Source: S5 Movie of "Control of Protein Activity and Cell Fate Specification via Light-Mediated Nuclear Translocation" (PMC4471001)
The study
The authors build a single-component, genetically encoded tag, LANS, and test it in mammalian cells, yeast and C. elegans. It combines a blue-light-sensitive AsLOV2 domain, a nuclear localization signal embedded in the end of that domain, and a constitutive nuclear export signal.

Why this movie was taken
It tests light targeted to a single cell in a living embryo. It shows MS lineage cells (mesodermal precursors) on the ventral surface of a late gastrulation-stage C. elegans embryo. They express LANS4 fused to the red fluorescent protein mKate2 from the ceh-51 promoter, on an extrachromosomal array in a wild-type background. Left panel: mKate2 fluorescence in grey. Right panel: mKate2 in red over DIC (transmitted light). Laser scanning confocal, 100X objective, one image every 10 s; for part of the recording a 458 nm laser is scanned over a chosen region between images. mKate2 can photobleach during imaging. No clock or scale bar is visible in the first and last frames.

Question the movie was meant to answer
How is the mKate2 signal distributed within the targeted cell and its neighbours over time, with and without blue light?

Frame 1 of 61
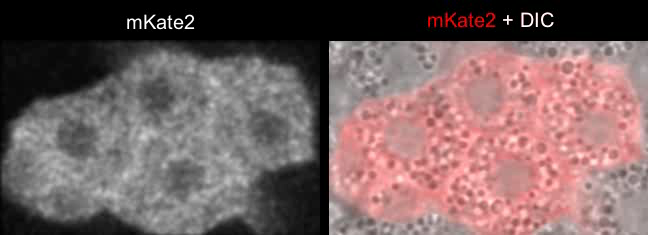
These are mesodermal precursors of the MS lineage, packed together on the ventral surface of the embryo. The ceh-51 promoter drives LANS4-mKate2 in them, while the bordering cells of other lineages stay dark. The tag's location reflects a balance between two nuclear transport routes. From other work, in the dark the AsLOV2 Jα helix stays docked on its core and hides the embedded NLS from importins, so the constitutive NES, read by the exportin CRM1, dominates. Blue light forms a flavin-cysteine bond that loosens the helix and exposes the NLS, so import should outpace export; in darkness the bond decays and the NLS is hidden again. The longer-wavelength light that excites mKate2 should barely activate LOV2, so the tag can be watched without being switched.

The cells now appear to be in the dark state: mKate2 fills the cytoplasm, and at least four nuclei stand out as dimmer discs, matching the smooth, granule-free areas in DIC. The cytoplasmic mottling probably reflects yolk granules and other organelles excluding the protein. The nuclei are not black, from slight leakage inward or out-of-focus cytoplasm. No nucleus is enriched, so all start alike. The test is whether lighting one cell shifts its tag alone, and reversibly.

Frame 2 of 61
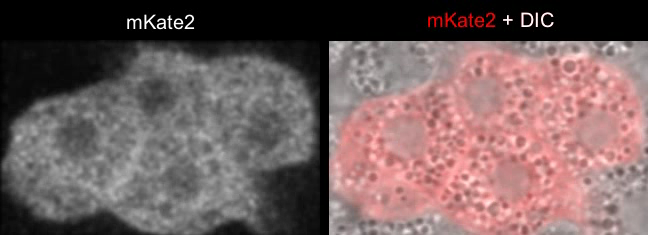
The tag is still held in the dark-state distribution: over roughly 10 s, all four clear nuclei remain dimmer than their cytoplasm, so NES-driven export still appears to outpace import in every cell. The nuclei of the lower and right-hand cells contrast a little less with their surroundings, but the cytoplasm around them has also dimmed, and a single interval cannot separate early import from a small focus change or noise. I would not call this a response yet.

What did change is the cytoplasm. The granules have rearranged, probably through cytoplasmic jostling plus a slight shift of the focal plane, and mKate2 now outlines many small dark holes the size of the DIC granules. That strengthens the earlier idea that yolk granules and other organelles exclude the tag. A brighter seam between the left and lower cells probably marks granule-poor cytoplasm along their contact. The slight overall dimming could be bleaching or focus.

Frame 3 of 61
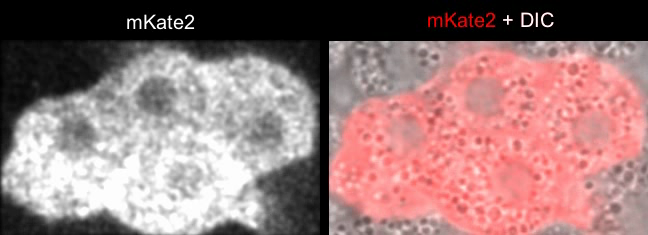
The tag is still mainly cytoplasmic: all four nuclei remain dimmer than the cytoplasm around them, so export still appears to outpace import and no cell has clearly responded to blue light.

mKate2 brightens about 1.75-fold across the whole group in one interval, including the nuclei, most strongly in the lower cell and the neighbouring part of the left cell. New synthesis is an unlikely cause, because fluorescent proteins generally need many minutes to mature, and nuclear import would only move existing tag within a cell. A change in excitation, detection or display is more likely, perhaps with a small focus shift, though the DIC nuclei and granules stay nearly in place. Light-induced brightening of mKate2 itself is possible but untested here.

The lower cell's nucleus has the weakest contrast, but much of its cytoplasm is saturated, which hides the true nuclear-to-cytoplasmic ratio, so early import there remains unproven. Nuclei in the less saturated upper and left cells keep the same ratio to their cytoplasm, about 0.6, as before the step; that is what a change in gain would do and a change in transport would not. Such a step says nothing about whether the earlier dimming was bleaching.

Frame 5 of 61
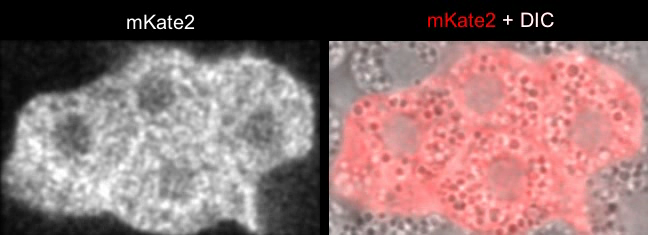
The tag stays in its dark-state balance: over these 20 s, all four nuclei are still dimmer than their cytoplasm, so export still appears to outpace import and no cell stands out as switched. The lower cell is the useful check. As saturation subsides, its nucleus shows again as a dim disc, clearest midway and a little less distinct now. Its weak contrast earlier was therefore probably near-saturation rather than import; sustained import should have kept filling the nucleus.

The general brightening does not reverse. mKate2 falls by only about 7-8% at each image and is still roughly 1.5 times as bright as before the step. A step that holds, followed by a smooth decline in every cell, fits a lasting change in excitation or detection with mKate2 bleaching on top of it. The loss affects nuclei and cytoplasm together, so it is not transport, and it is probably too fast for protein turnover.

Brighter seams now separate the lower cell from the left cell and the upper cell from the right one. They probably mark granule-poor cortical cytoplasm where neighbours meet, as suggested earlier, and help define which cytoplasm belongs to which nucleus.

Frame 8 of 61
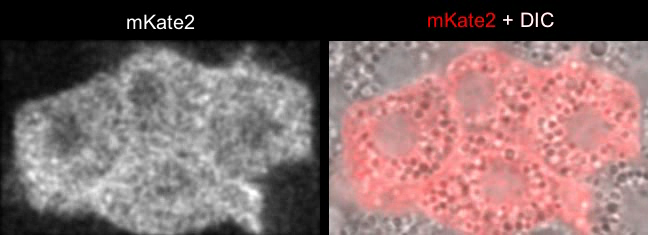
The tag remains in its dark-state balance about 70 s in: all four nuclei are still dimmer than their cytoplasm, so export still appears to outpace import and no cell shows a sustained response. The upper, left and right nuclei hold about 0.6-0.7 of their cytoplasm's signal throughout. The lower nucleus is the least excluded, at about 0.8; it seems to blend in at one image, but that is noise on a nearly steady value. Its smooth disc in DIC keeps its size, so the plane is not obviously grazing its edge. Its lower exclusion may reflect more out-of-focus cytoplasm above or below it, or a real difference between cells.

mKate2 dims by about 14% across the group, at the same steady pace as before, in nuclei and cytoplasm alike. Bleaching fits this; transport would brighten a nucleus while its cytoplasm dimmed.

The cells themselves are moving a little. The nuclei shift slightly in the same direction, the upper and left ones most, granules reshuffle, and the granule-poor extension beside the lower cell broadens. These probably reflect ordinary shape changes and rearrangement during late gastrulation, along with some movement of the whole embryo.

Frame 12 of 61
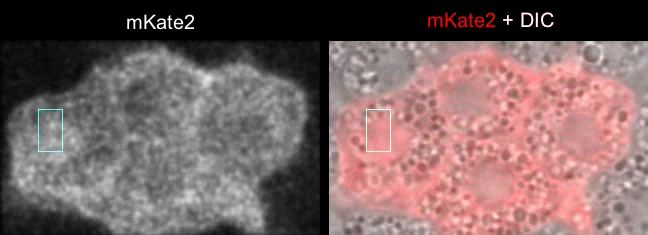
The left cell has switched: import of the tag now outpaces export there, while its neighbours stay near the dark-state balance. The outlined region, presumably the 458 nm target, appears over part of its nucleus at about 80 s, when that nucleus is still dim. mKate2 there matches the cytoplasm about 10 s later and modestly exceeds it by about 110 s, and the smooth DIC nucleus takes on the tag's signal. Its cytoplasm toward the upper cell darkens, as redistribution would predict, though crowded granules contribute.

The filling extends beyond the outline, so activated molecules are probably diffusing. Light passing through cytoplasm around the nucleus would uncage the NLS, letting importins carry tag in despite the constitutive NES. Bleaching could not brighten one nucleus as the group dims.

The upper, lower and right nuclei stay dimmer than their cytoplasm, but with softer contrast. Focus or bleaching probably explains this; weak activation by scattered light is not excluded.

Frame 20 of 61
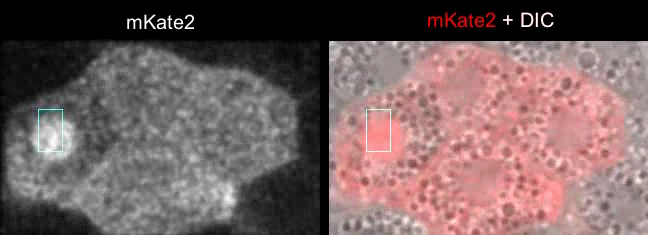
The left cell now strongly favours import. With its target region still outlined, its nuclear mKate2 rises from about 1.3 times its cytoplasm to about 1.9 times by 190 s, and it is already clearly the brightest compartment in the group by about 140 s. All the cells brighten by roughly an eighth at 140 s, probably another change in detection, which exaggerates that step; the nucleus gains on its own cytoplasm before and after it. mKate2 also thins around the nucleus, especially toward the upper cell, supporting redistribution of existing tag, although granules still darken that side. Signal fills a round nucleus wider than the outline, so uncaged tag probably diffuses and enters around the envelope.

No neighbour concentrates the tag, but all three other nuclei are losing exclusion: from about 0.7-0.8 of their cytoplasm at the start of this interval to about 0.8-0.9 now, still visible as faint dim discs when successive images are considered together. Uniform bleaching alone would preserve the ratio. A fixed background or out-of-focus signal under a fading tag could raise it, and so could weak activation by stray blue light.

The lower cell's extension shortens and its end becomes blunt, leaving a bright edge, probably granule-poor cytoplasm, as the cells continue to change shape.

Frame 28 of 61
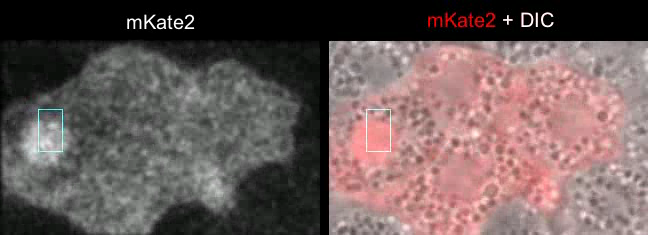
The left cell has settled into an import-dominated steady state: its nucleus remains clearly the brightest compartment, and after a last small rise its signal holds at about twice that of its cytoplasm from roughly 210 s. Import has probably come into balance with NES-driven export. Because the ratio is steady while the whole group dims, bleaching is not simply hiding a large further gain. The nucleus also drifts away from the upper cell, so that the target outline covers only about half of it by 270 s. Enrichment persists across the round nucleus, as expected if activated tag diffuses and stays uncaged between scans.

None of the other nuclei exceeds its cytoplasm, so strong import remains confined to the targeted cell. The lower nucleus now matches its cytoplasm, while the upper and right ones remain about a tenth dimmer on average. Weak stray activation there is still unresolved.

Around 240 s, an unlabelled cell with a smooth, nucleus-like centre appears beneath the lower cell and indents it, leaving the bright extension as a narrow lobe. It may be pushing in or rising into focus. The notch between the upper and right cells also deepens, consistent with continuing gastrulation movements.

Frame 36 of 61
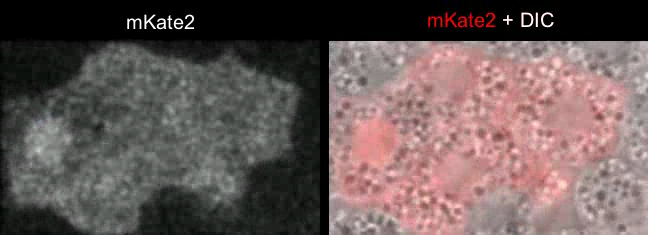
The left cell has begun to return to export. Its target outline is last seen at about 300 s, when the nucleus is a crisp disc ringed by dim cytoplasm, still at its plateau of about 2.1 times the cytoplasm. That ratio stays near 2 until about 330 s and then falls, so by 350 s the nucleus is still clearly the brightest compartment at about 1.7 times its cytoplasm.

The fall begins within some tens of seconds of the outline going, as expected if flavin bonds decay, Jα helices redock over the NLS, and NES-driven export regains control. Wild-type AsLOV2 reverts with a time constant of about 55 s in purified protein [PMC3867380], so a short lag before net export is plausible. Bleaching contributes to the dimming, but the nucleus loses more than a quarter of its signal in this time while the surrounding cytoplasm loses much less, and its smooth DIC disc persists. That favours net export.

The other nuclei still roughly match their cytoplasm or stay slightly below it, with no enrichment. The lower lobe also brightens around 310 s and fades, but it is granular cytoplasm in DIC, so changing thickness or focus is likelier than nuclear transport.

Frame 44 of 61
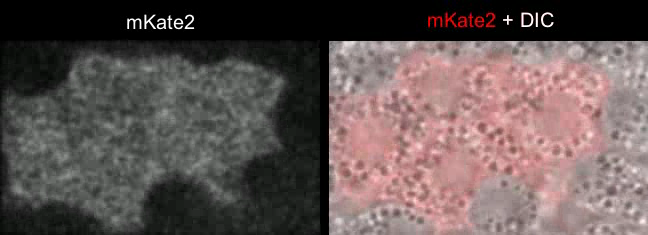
The left cell exports most of its extra nuclear tag in this interval. Its nucleus is still clearly the brightest compartment at about 360 s. It falls to about 1.5 times its cytoplasm by 370-380 s, so half the excess has gone roughly 70-80 s after the outline disappeared. It then fades unevenly to an excess of some 20-30% by 410-430 s, hard to see in single noisy mKate2 images but still visible as a slightly stronger disc over DIC. The smooth DIC nucleus persists, and mKate2 recovers in the depleted cytoplasm toward the upper cell relative to other cells' cytoplasm, which favours redistribution over bleaching alone. The pace plausibly combines LOV2 dark reversion, about 55 s in purified protein [PMC3867380], with the time needed for CRM1 export.

No neighbouring nucleus gains tag above its cytoplasm beyond the noise, and none regains the clear initial exclusion, so recovery to the starting state is unproven.

The unlabelled cell beneath the lower cell now shows a larger, rounder profile, and the adjoining labelled lobe thins to a strand. Neighbours are probably moving over or between the MS cells, though a depth change may contribute.

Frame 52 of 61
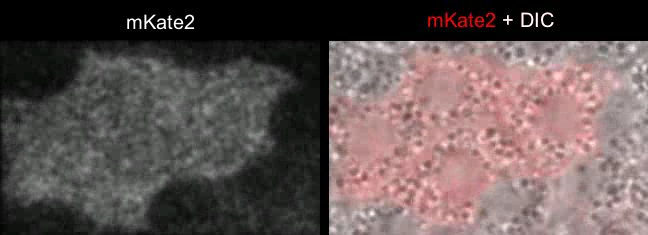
The left cell loses the last of its light-driven excess: its nucleus goes from about 1.2 times its cytoplasm at 440 s to level with it by 510 s, although DIC still shows a smooth nuclear disc there. With no target outline for over three minutes, this fits a hidden NLS and CRM1 export having removed the accumulated tag. The balance levels off rather than going on to the clear exclusion seen at the start. The untargeted nuclei are not all alike: the lower one matches its cytoplasm, the right one is slightly dimmer, and the upper one is about 15% dimmer, a little more excluded than around 300 s. In a whole-embryo movie of the same tag, lit nuclei become dimmer than their cytoplasm within about a minute of darkness, so slow reversion of LOV2 is an unlikely cause of the missing exclusion. Background and out-of-focus signal over a bleached tag are likelier, with other light activation not excluded. Reversal of the enrichment is therefore well supported, but full return to the dark state is not.

The labelled strand beside the unlabelled cell under the lower cell fades and is gone by about 480 s, leaving unlabelled neighbours adjoining each other. A faint haze of mKate2 grows where those neighbours lie, to nearly twice its earlier level in places, while the MS cells themselves do not brighten. This suggests that labelled cytoplasm lies out of focus beneath them, so the lobe was probably covered or drawn inward rather than lost. The right cell's outer corner also draws out into a point, so cell shapes keep changing.

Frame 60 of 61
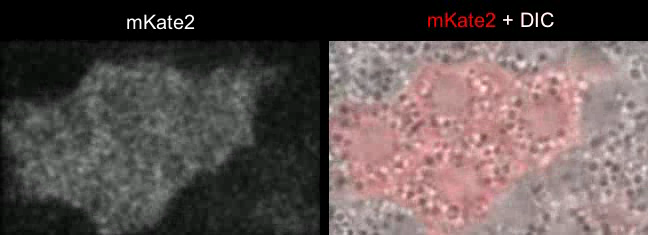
The left cell's transport balance has stayed flat: about 590 s in, nearly five minutes after the target outline was last seen, its nucleus still matches its cytoplasm in mKate2, and DIC still shows its smooth disc. The import bias does not return without targeting. No untargeted nucleus clearly gains tag either: the lower and right ones are level with their cytoplasm within noise, and the upper one stays modestly dimmer, so exclusion survives weakly there. More time in the dark has not restored the strong exclusion seen at the start. Background and out-of-focus cytoplasm over a bleached tag remain the likelier reasons, with stray activation unresolved.

The MS cells are the part still changing. Unlabelled neighbours steadily close in on the right cell: its outer edge comes nearer its nucleus, its pointed corner thins and fades, and its lower border with the lower cell straightens into a diagonal. The labelled area in this plane shrinks by about a tenth over the interval. Neighbours are probably spreading over the MS cells as they internalize; in other C. elegans gastrulation imaging, surrounding cells send extensions that seal over internalizing cells [PMC3583717]. A drifting focal plane could contribute.

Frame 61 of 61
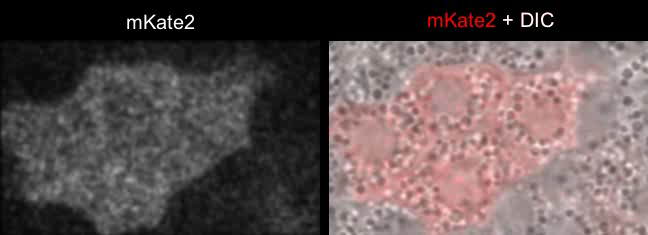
The targeted left cell shows no further change in transport over this last 10 s. Its nucleus still roughly matches its cytoplasm in mKate2, while DIC keeps a smooth, granule-free disc. No neighbouring nucleus becomes clearly enriched, and the upper one is still slightly dimmer than its cytoplasm. The fine patches of signal rearrange throughout the group, but at this low signal they are no larger than noise and granule movement, so they say nothing about import or export. The cell outlines also hold, with the right and lower cells still bordered by unlabelled neighbours along the same diagonal.

Across the movie, only the left cell strongly concentrated LANS4 in its nucleus, to about twice its cytoplasm during targeting. It lost half that excess within about 80 s of the outline going and essentially all of it within about three and a half minutes. This supports local, reversible control, most simply by exposing and then hiding the NLS against constant NES-driven export. The strong initial exclusion never returns in any cell, though a weak remnant shows in the upper one, so complete recovery, and freedom from weak stray activation in the neighbours, remain unproven.

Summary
LANS4-mKate2 is held in a balance between a constant CRM1-read export signal and an NLS that, from other work, the LOV2 helix hides in the dark and exposes in blue light. For about 70 s, export dominates: the four clear MS nuclei hold about 0.6-0.8 of their cytoplasm's signal. The target outline appears on the left cell at about 80 s. Its nucleus matches the cytoplasm about 10 s later, exceeds it by 110 s, is the brightest compartment by about 140 s and holds at about twice its cytoplasm from 210 s, while nearby cytoplasm thins. The outline is last seen at about 300 s. The ratio stays near 2 for some 30 s, has lost half its excess by 370-380 s, is still 20-30% in excess around 410-430 s and is level by about 510 s. Group-wide jumps in brightness at 20 s and 140 s are probably changes in detection, and a smooth decline, probably bleaching, follows. Unlabelled neighbours meanwhile close in around the MS cells, as expected in late gastrulation.

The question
The movie answers this partly. It is clear for the targeted cell: its tag goes from nuclear exclusion (frames 1-8) to strong nuclear enrichment during targeting (frames 12-31, about twofold from frame 22), then returns to equality in the dark (falling through frames 34-51, holding to 61). No neighbour clearly enriches its nucleus, so strong import is confined to one cell. The answer is less clear for the baseline: neighbouring nuclei lose most of their exclusion gradually from about frame 9 to frame 30, and only the upper one stays modestly dimmer to the end. In the whole-embryo movie of the same tag, nuclei become dimmer than their cytoplasm within about a minute of darkness, so slow LOV2 reversion is unlikely to explain the missing recovery here. Weak stray activation and complete recovery remain unresolved, with bleaching, noise and focus as complications. One cell, without an untargeted control movie of these same cells, cannot settle them.

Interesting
1. Untargeted nuclei lose exclusion while blue light is on their neighbour. Upper and right exclusion is nearly steady before the outline appears and weakens afterwards, as stray light would predict, but the tag is bleaching throughout, and a fixed background under a fading signal would do the same. The upper nucleus is slightly more excluded late (about 0.85 of its cytoplasm) than around 250-390 s (about 0.93), a small difference that edge position or focus could produce. I am confident of the loss, not its cause. Test with unilluminated embryos, a light-insensitive LOV2 mutant and z-stacks.

2. The whole left nucleus fills although the outline covers only about half to two-thirds of it, and enrichment persists as the nucleus drifts. Activated tag probably diffuses and stays uncaged between scans; scattered light could also do this. I am fairly confident. Test by targeting cytoplasm alone, and with fast- and slow-reverting LOV2 variants.

3. An unlabelled cell indents the lower cell from about 240 s, and the adjoining labelled lobe thins and vanishes by about 480 s. As it goes, a faint mKate2 haze grows under the unlabelled neighbours, suggesting labelled cytoplasm lies beneath them. Covering by neighbours fits, as surrounding cells extend over internalizing cells in other C. elegans imaging [PMC3583717]; retraction inward or a depth change could look similar. I am moderately sure. Test with membrane markers in 3D and by perturbing myosin in each cell group.

